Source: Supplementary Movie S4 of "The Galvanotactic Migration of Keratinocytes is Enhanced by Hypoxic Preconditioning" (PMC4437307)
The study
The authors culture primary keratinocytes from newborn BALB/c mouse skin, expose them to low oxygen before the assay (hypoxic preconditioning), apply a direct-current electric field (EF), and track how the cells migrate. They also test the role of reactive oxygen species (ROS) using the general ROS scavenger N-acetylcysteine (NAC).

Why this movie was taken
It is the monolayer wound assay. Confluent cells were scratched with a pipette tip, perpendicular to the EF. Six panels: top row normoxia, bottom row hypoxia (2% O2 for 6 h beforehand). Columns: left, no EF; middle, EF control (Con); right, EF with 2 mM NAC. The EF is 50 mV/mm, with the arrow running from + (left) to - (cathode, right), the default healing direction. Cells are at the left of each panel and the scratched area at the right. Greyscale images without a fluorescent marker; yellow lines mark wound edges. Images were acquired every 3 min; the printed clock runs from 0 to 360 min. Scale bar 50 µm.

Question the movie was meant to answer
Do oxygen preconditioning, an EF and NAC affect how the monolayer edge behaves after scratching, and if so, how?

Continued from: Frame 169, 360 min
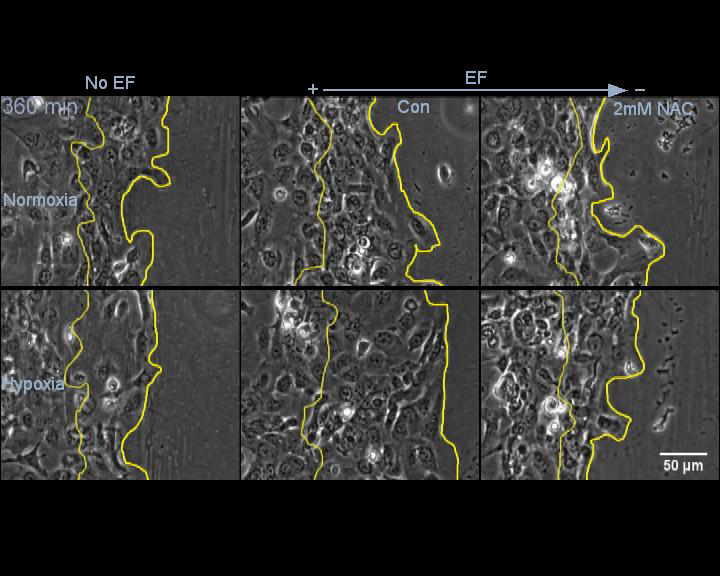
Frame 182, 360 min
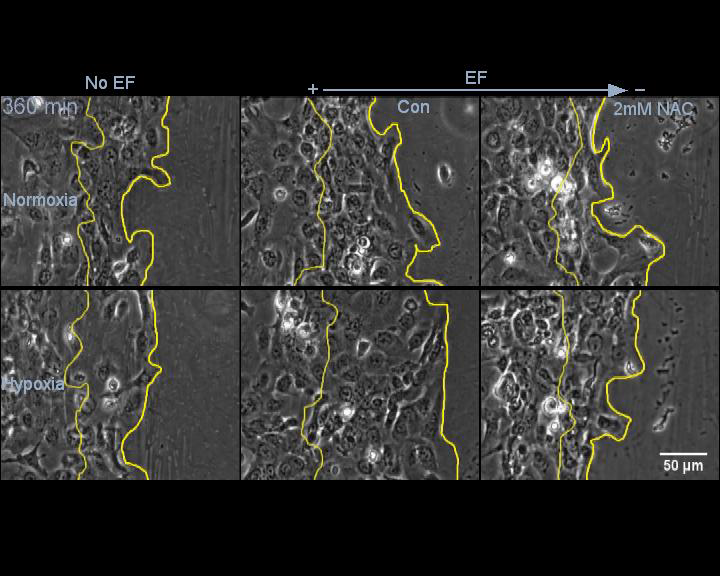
The cells show no further behaviour: the clock remains at 360 min and the sheets, detached cells and rounded cells are identical, so this is still the held final image. It cannot tell us whether migration was slowing or would have continued.

The held margins do qualify how I read collective advance. In normoxic EF, the compact detached cell lies beyond the traced front, while an elongated cell lower down, near the sheet, forms the outward lobe, so that margin depends partly on which cells count as attached. In the hypoxia-preconditioned EF sheet, many cells fill the strip behind the front, so its larger advance does not rest on one or two escapees. Its evenness, which I took as coordination, is weaker evidence, because the nearly straight trace may smooth over gaps between leading cells. Whether those cells were pulled through junctions or each followed the field remains unresolved here.

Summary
Scratching frees one side of the margin keratinocytes, which must polarise, protrude and re-adhere while followers fill in behind. In other work, wound-like fields bias this programme toward the cathode, partly through EGFR and PI3K (PMC5756539). Here most edges lagged for about an hour; hypoxia-preconditioned cells in the EF crossed the margin first, with and without NAC, by about 45-57 min. Only the NAC-free sheet turned this into a multicellular outgrowth, about 70 µm out by 174 min, which then advanced by repeated surges, stalls and repolarisation while followers spread into a fan. Normoxic EF cells advanced more unevenly, with single cells detaching from about 156 min. NAC-treated cells still protruded, and one normoxic cell broke out at about 288 min, rounded up and probably re-attached. Without EF, hypoxic cells left the margin by 93 min and normoxic ones from about 141-174 min, then both edges crept outward, with a late broad normoxic lamella at 324-357 min. Mean final advances were about 130 µm for hypoxia with EF (110-150), 90 for normoxia with EF, 65-70 without EF and 55-60 with NAC.

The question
The movie answers partly. The EF was associated with faster edge advance, most strongly after hypoxia: that sheet leads at 174 and 288 min and covers the most ground at 360 min. Hypoxia without EF gave little visible benefit, suggesting that preconditioning amplifies the field response. With NAC, neither EF-exposed sheet exceeded the no-EF sheets, and hypoxia's large advantage was lost, consistent with a ROS contribution. NAC did not block protrusion or cell exit, and did not delay the first exits after hypoxia, so the difference lies in sustained, collective advance. Without a NAC, no-EF panel, general slowing or poorer health cannot be excluded. Without a reversed field, faster healing cannot be fully separated from directional sensing; direction also varies between cell types, since HaCaT keratinocyte sheets move to the anode (PMC7753989). There is one field per condition, and traces depend on which cells count as attached.

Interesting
First, leading cells in both NAC-free EF sheets often lay across the field with a broad cathodal lamella (204-240 and 336-360 min), and turning to point along it accompanied some surges (147-174, 246-252 and 279-288 min). Many electrotaxing cells lie across the field, perhaps because this improves sensing (PMC12193095); orientation may also set stride length. Confidence is moderate; track cell axis against speed, with actin and focal-adhesion reporters.

Second, detached cells in normoxic EF and normoxic NAC rounded up, then elongated and moved again, without visible division. Adhesion turnover, rather than protrusion, may limit migration. Confidence is moderate for re-adhesion, low for the cause; image paxillin and vary matrix density or myosin activity.

Third, bright, rounded cells are most abundant in both NAC sheets throughout and increase after about 240 min, especially near the old normoxic margin. They could reflect weakened adhesion or injury that slows healing independently of ROS signalling. Confidence is low, because many were already present at 0 min and they also increase late in the fast hypoxic EF sheet; add viability dyes, a NAC-without-EF control and a second scavenger, alongside live ROS measurement.

